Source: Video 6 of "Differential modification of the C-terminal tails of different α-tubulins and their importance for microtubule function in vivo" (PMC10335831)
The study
The authors examine TTLL5, an enzyme of the family that adds glutamate side chains to the tails of tubulin, the building block of microtubules. They study TTLL5 mutants in fly ovaries and in the wing nerve of adult flies.

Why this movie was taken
It compares mitochondrial transport in axon bundles of the L1 wing vein (wing arch region) in living, CO2-anaesthetised 1-2-day-old adults. Bright signal is mitochondria labelled with Mito::GFP, expressed in neurons with Appl-Gal4. Top panel: control. Bottom panel: TTLL5 E517A over a deletion of the gene, a point mutation designed to inactivate the enzyme. Single focal plane, spinning disk; the methods give one frame every 2 s for 3 min. No clock is printed. Each panel has its own 10 µm scale bar. The black area at lower right is empty fill. Movement towards the thorax is anterograde (kinesin-driven), away from it retrograde (dynein-driven); which side faces the thorax is not marked.

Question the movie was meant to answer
How do mitochondria move along the axons in each direction, and does this differ between control and mutant?

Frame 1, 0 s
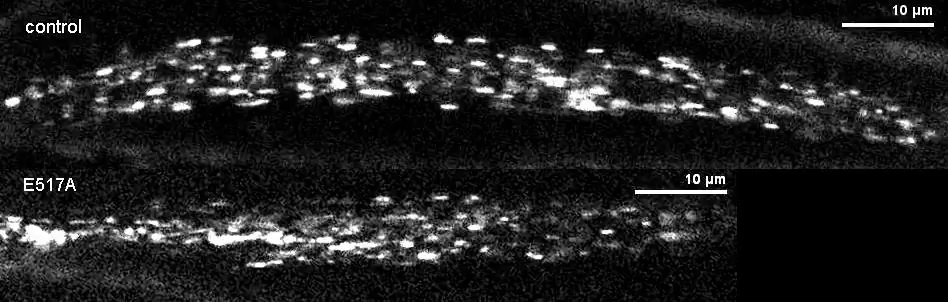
The L1 vein carries a bundle of sensory axons from neurons along the wing margin towards the thorax, and each axon relies on mitochondria delivered along its microtubules. In fly axons generally, microtubule plus ends point away from the cell body, so kinesin-1, coupled to mitochondria through Milton and Miro, drives them towards the thorax, while dynein returns them. Many mitochondria stay docked at any moment, supplying ATP and buffering calcium locally. Both motors walk close to tubulin's acidic C-terminal tails, where TTLL5 adds glutamates. The E517A mutant, with no wild-type copy, should therefore test whether this modification tunes motor-driven transport, perhaps in one direction more than the other.

In the control, Mito::GFP marks many separate mitochondria, mostly short rods about 1–2 µm long aligned with the axons and spread throughout the bundle. The mutant axons are also well stocked, so loss of TTLL5 activity has not emptied them of mitochondria. Some of their signal forms longer streaks and a large cluster at one end, where the labelled bundle is narrow. That could be real accumulation, but overlapping axons, a nearby cell body or a different vein position could explain it equally well. One frame cannot separate moving from docked mitochondria, or show direction.

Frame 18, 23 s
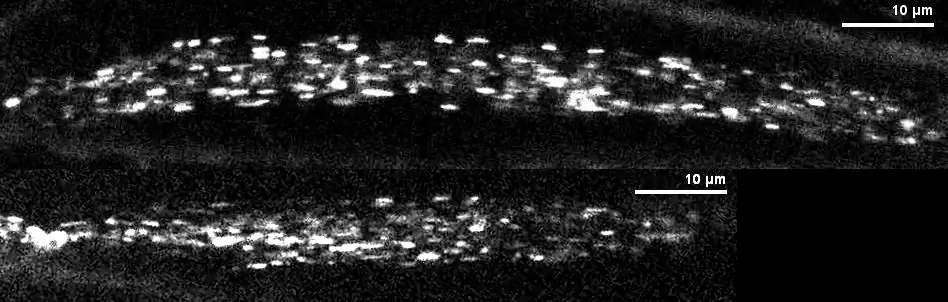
Motors are already moving mitochondria in both nerves while most stay docked. In the control, many bright rods hold position for the full 23 s, so the nerve itself is not drifting. Near the tapered end of the bundle, one mitochondrion nearly stalls between 4 and 11 s, then runs about 3 µm toward the wider part by 19 s, roughly 0.4 µm/s. That stop-and-go pattern fits motor transport, not diffusion; the pause could reflect motor detachment, opposing motors or brief anchoring. A second, small mitochondrion along the bundle's edge runs about 5 µm the same way, near 0.3 µm/s, and stops beside a neighbour at about 20 s. Contact or fusion is unproven, since they may lie in different axons.

Mutant mitochondria also include many stationary ones. The long streak loosens into shorter pieces, so at least part of it was probably several mitochondria overlapping, while the end cluster stays put. Two others clearly travel, in opposite directions: an elongated one near one edge moves about 4 µm toward the end cluster, and one along the other edge moves about 4 µm away from it, each near 0.17 µm/s. Transport both ways therefore persists without TTLL5 activity, probably by kinesin and dynein, though which is which cannot be told without the thorax side.

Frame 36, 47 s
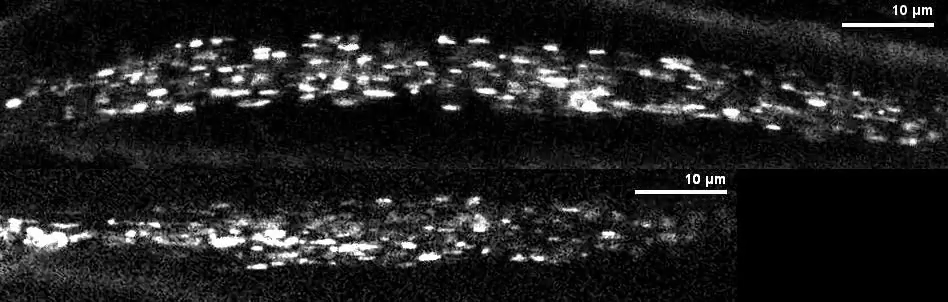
Transport in the control is a set of motor-driven runs, in both directions, through a mostly docked population. One mitochondrion at the bundle's edge travels about 6 µm in 24 s, passing docked neighbours and averaging roughly 0.25 µm/s in the same direction as the earlier runner. This sustained, one-way travel suggests that one motor type dominates on that organelle. Another, far along the nerve, goes the opposite way and faster, about 6 µm between 38 and 47 s, near 0.65 µm/s. Opposite runs probably mean that both kinesin and dynein are working, but they cannot be told apart without knowing the thorax side. The mitochondrion that had closed on a neighbour is still beside it, and two peaks can be made out at 47 s, so fusion remains unsupported.

In the mutant, the end cluster and many rods stay docked. The elongated mitochondrion near one edge keeps moving toward the cluster, about 2.7 µm in the interval, roughly 0.1 µm/s. The one along the opposite edge goes on in the other direction, about 5 µm at 0.2 µm/s, and nears a docked neighbour. Axons without TTLL5 activity thus sustain transport both ways, but a slow track or two cannot show that the mutation slows transport or favours one direction.

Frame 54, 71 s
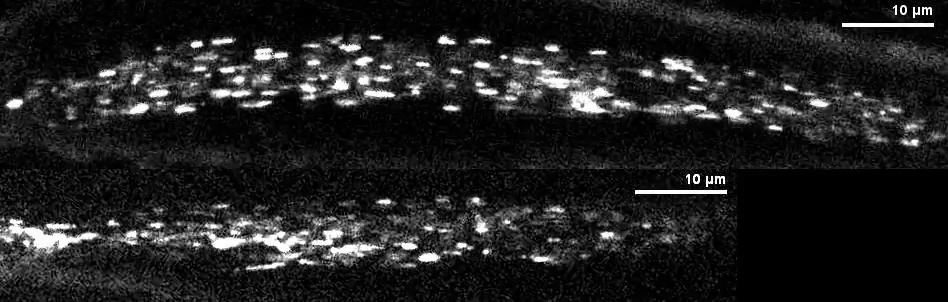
Without TTLL5 activity, motors can still carry a mitochondrion on a long, brisk run. In the mutant, one organelle emerges from a dense group of docked mitochondria and covers about 6 µm in 24 s, away from the end cluster. It averages 0.25 µm/s, slows between roughly 55 and 63 s, then speeds up again. The mitochondrion on the edge closes on its docked neighbour in the same direction; overlap does not establish fusion. The elongated one that was heading toward the cluster advances less than 2 µm and stands almost still from about 52 s. A pause of this kind could be a tether or balanced motors.

In the control, the edge runner passes a docked neighbour and covers about 7 µm, mostly in the second half. Such speed changes probably reflect changes in engaged motors, or local obstacles. Deeper in the bundle another mitochondrion moves about 5 µm the opposite way, near 0.2 µm/s. The small mitochondrion that had stopped beside a neighbour, or a companion lying there, leaves at about 62 s and travels some 3 µm back the way the first had come. Contact there was therefore not lasting fusion, and if it is the same organelle, it switched its dominant motor.

The best runs match in average speed, but this does not exclude a difference in speed, pausing or the number of moving mitochondria. Most mitochondria in both nerves stay docked, and the thorax side remains unknown.

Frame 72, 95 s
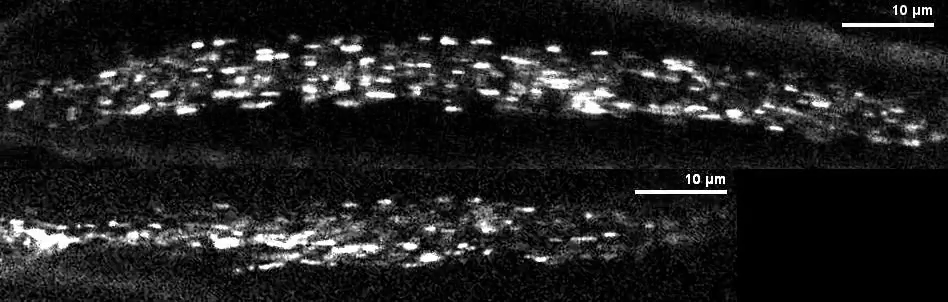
Motors carry several mitochondria out of mostly docked populations, and the mutant's runs are at least as brisk as the control's. Without TTLL5 activity, one mitochondrion leaves the dense docked group and travels about 10 µm away from the end cluster, near 0.4 µm/s. It is lost against a bright docked clump at about 88 s and probably reappears beyond it, still moving. Near one edge, another covers about 9 µm the same way at a similar speed and reaches a faint docked neighbour by 95 s, where overlap explains the brighter spot as well as fusion would. On the other edge, a mitochondrion emerges from the far side of the docked one it had overlapped and runs a further 7 µm before dimming, most likely by leaving the focal plane. Overlap there was a passage, not lasting fusion. In the opposite direction, the elongated mitochondrion resumes after its pause and advances about 3 µm toward the cluster.

In the control, the edge runner advances only about 4 µm and slows steadily. A second mitochondrion follows it along the same edge, covering about 7–8 µm at 0.3 µm/s. Another moves about 3 µm the opposite way.

TTLL5 activity is therefore not required for fast transport away from the cluster. Whether it restrains motors or changes how many mitochondria move cannot be judged from these few tracks.

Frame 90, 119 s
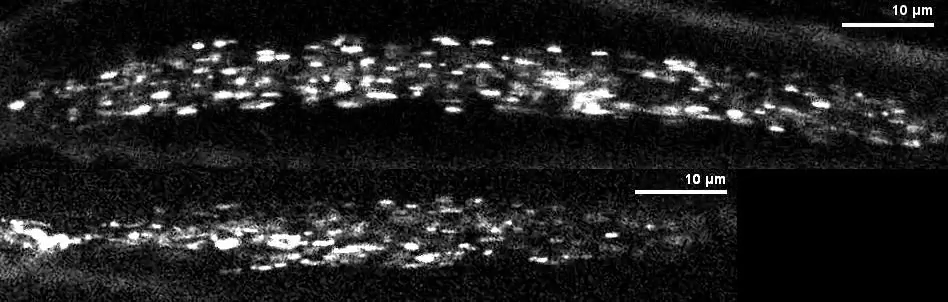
Motors deliver long, fast runs in the less common direction in both nerves. Without TTLL5 activity, an elongated mitochondrion near the thinner end of the signal holds still until about 99 s, then covers nearly 10 µm toward the end cluster by 119 s, at a fairly even 0.45–0.5 µm/s. That abrupt start and sustained run suggest undocking or a switch in the dominant motor. It passes over a smaller docked mitochondrion, which reappears in place behind it, so here overlap was not fusion. The elongated mitochondrion on the edge, which had been inching the same way, covers about 7 µm between 99 and 109 s and then stops dead. One organelle can thus go from pause to fast run and back within seconds.

In the control, a mitochondrion deeper in the bundle leaves at about 101 s and covers about 10 µm by 119 s, near 0.55 µm/s, opposite to the edge runners. Fast travel in this direction is therefore not peculiar to the mutant. The leading edge runner slows, halts by about 108 s and stays beside a docked neighbour, so a moving mitochondrion has become a docked one. Its follower advances about 5 µm at 0.2 µm/s.

Both motor types appear able to drive transport in each genotype; which direction is kinesin's remains unknown. Most mitochondria stay docked, and these runs show capacity, not average speed or frequency.

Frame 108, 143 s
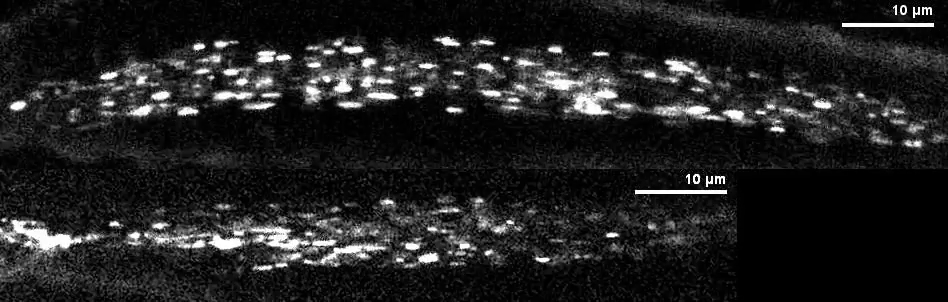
Docking holds most mitochondria in place in both nerves, and now also holds two that were recently running. The control's leading edge runner and the mutant's elongated edge mitochondrion both stay where they stopped for the full 24 s, as do most control rods and the mutant's end cluster. Axons without TTLL5 activity can therefore still capture and keep mitochondria. Tethering to microtubules or other cytoskeleton is likely, though balanced or inactive motors would look the same.

Motors still move others. In the control, the mitochondrion running opposite to the edge runners continues for about 10–11 µm, near 0.45 µm/s, past docked neighbours that stay put. The second edge runner advances about 5–6 µm the other way, and one deeper in the bundle covers about 5 µm in that same direction, so both directions are active at once.

In the mutant, a small mitochondrion near the bundle's edge advances about 2.5 µm away from the end cluster between 135 and 143 s, roughly 0.3 µm/s, approaching a large docked one. Near the opposite edge, another holds until about 123 s, then moves off in the same direction and dims within a few seconds while its neighbour stays bright. It probably left the focal plane, since bleaching would dim both.

Neither the docking nor the runs separate the genotypes in this interval.

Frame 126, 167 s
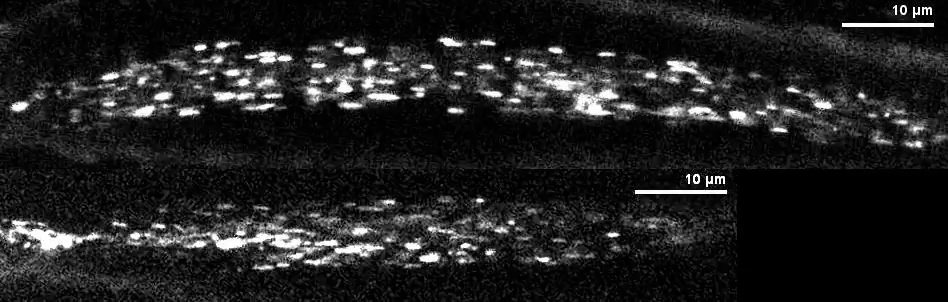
Without TTLL5 activity, motors drive mitochondria both ways within the same stretch of nerve, and one mitochondrion switches from creeping to running. The elongated mitochondrion near the bundle's edge leaves its resting place and drifts about 2.5–3 µm toward the end cluster by 162 s, roughly 0.15 µm/s. It then covers about 5.5 µm in the next 4 s, near 1.4 µm/s, and can be followed from image to image as one organelle. Escape from a tether or an opposing motor is a likely cause.

Deeper in the bundle, another mitochondrion covers nearly 5 µm away from the cluster between 159 and 167 s, at a steady 0.6 µm/s. A third runs toward the cluster at about 1 µm/s between 156 and 166 s, past the small docked mitochondrion that an earlier one had also passed. This strengthens the case that both motor types work in the mutant.

In the control, the mitochondrion running opposite to the edge runners almost halts until about 152 s, then speeds up to about 0.6 µm/s. It merges in view with two docked mitochondria in turn and comes out on the far side by about 167 s, leaving both in place. Control organelles therefore also pause, restart and pass docked neighbours. Most mitochondria in both nerves stay docked, and picking out the fastest mutant runs cannot show that the mutation raises average speed.

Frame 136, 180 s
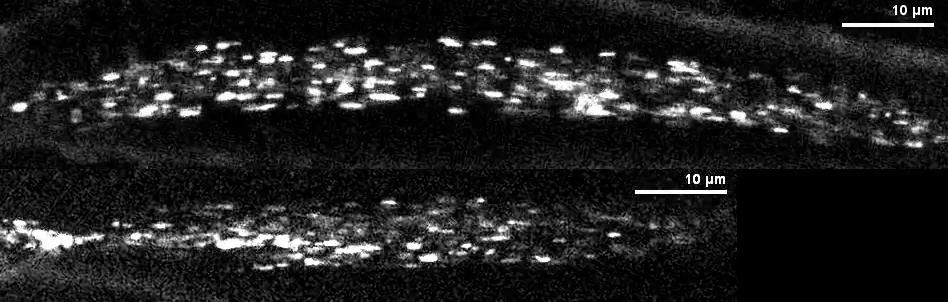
Without TTLL5 activity, motors sustain one of the longest and fastest runs so far. The elongated mitochondrion near the mutant bundle's edge travels about 9 µm toward the end cluster in 13 s, averaging roughly 0.7 µm/s. It slows to about 0.6 µm/s from 169 to 176 s, then speeds up, if the organelle seen at 180 s is the same one. It passes beside a docked neighbour without a clear stop. Probably one motor type stays engaged with little opposition. Deeper in the bundle a smaller mitochondrion also heads toward the cluster, about 3 µm between 168 and 172 s.

The mitochondrion that had been running the other way fades within about 4 s, most likely by leaving the focal plane.

In the control, the mitochondrion that had just passed two docked ones comes to rest beyond them and stays there to the end, so it too has gone from running to docked. Others in the control mostly stay docked. The mutant's microtubules clearly permit fast travel in both directions, as the control's do, but testing for altered pausing, frequency or direction bias needs many tracks and a known thorax side.

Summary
Wing sensory axons distribute mitochondria by holding most in place while motors carry others along microtubules, in both directions in both nerves. Many Mito::GFP rods stay recognisable from 0 to 180 s, apart from a slow drift of about 1 µm or less that is negligible beside the runs. In the control, a mitochondrion along the bundle's edge covers about 6 µm between 23 and 47 s, slows from about 75 s and halts beside a docked neighbour by about 108 s, where it stays; a second one follows it along the same edge. Another control mitochondrion goes the opposite way, at about 0.55 µm/s from 101 to 119 s and 0.45 µm/s from 119 to 143 s, nearly halts, passes two docked ones and comes to rest by 168 s.

TTLL5 E517A axons also keep docked mitochondria, including a persistent end cluster, and move others both ways. Runs away from the cluster reach 0.25 µm/s (47–71 s), about 0.4 µm/s (71–95 s) and 0.6 µm/s (159–167 s). Runs toward it reach 0.45–0.5 µm/s (99–119 s), about 1 µm/s (156–166 s) and briefly 1.4 µm/s (162–166 s). Opposite runs probably reflect kinesin and dynein, so both appear to work without TTLL5 activity. Speed changes within runs probably reflect changing motor engagement, tethers or obstacles.

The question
The movie answers partly how mitochondria move: intermittent, directed runs in both directions amid a docked majority. One direction dominates. Among bright, steady control tracks of at least 3 µm, 42 go with the edge runners and 7 go the other way. The mutant shows the same kind of bias, away from the cluster, though its crowding makes counts unreliable. In young fly wing nerves anterograde runs are the commoner kind (PMC4732301), so the busy direction is probably anterograde, kinesin-driven traffic; the unmarked thorax side leaves this a guess.

TTLL5 activity is not essential for fast transport either way. This fits the normal vesicle transport reported in larval motor axons of TTLL5 mutants (PMC5701211). A genotype difference is not established. The fastest mutant runs (1–1.4 µm/s) exceed the fastest control runs I traced (0.6–0.7 µm/s), and the mutant seems to show somewhat more traffic in the minor direction. But there is one nerve per genotype in one focal plane, the mutant bundle is more crowded, and pausing could not be compared reliably.

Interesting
1. One mutant mitochondrion can be followed for the whole movie, about 39 µm toward the cluster. It inches at 0.1–0.2 µm/s, pauses (52–72 s), bursts about 7 µm in 10 s, rests for some 40 s (109–150 s), creeps, then runs at up to 1.4 µm/s. It may repeatedly escape a tether or an opposing motor; only identity at the very end is uncertain. Faster imaging of sparsely labelled axons, with reduced dynein or the anchor syntaphilin (if a fly equivalent exists), would test this.

2. Moving mitochondria pass docked ones without capture in both genotypes: in the mutant at 48–90 and 99–119 s, in the control at 156–168 s, with the docked ones left in place. They may use separate tracks or different axons. Passage is clear, a shared axon is not. Single-axon labelling, with photoactivatable matrix GFP to detect fusion, would distinguish these.

3. In the control, a small mitochondrion runs up to a neighbour by 20 s, and at 62 s one leaves that spot the way it came. If they are the same organelle, it reversed, which is rare in these axons (PMC4732301). A companion lying there is the alternative; photoactivating single mitochondria would decide.

4. The mutant's end cluster persists throughout, while the nearby long streak loosens by 47 s and looks more continuous again at 180 s. The cluster could be a docking hub, a cell body or overlapping axons; a mutant effect is speculative. Volume imaging with a membrane marker at matched vein positions, in several flies and with a TTLL5 rescue, would tell.

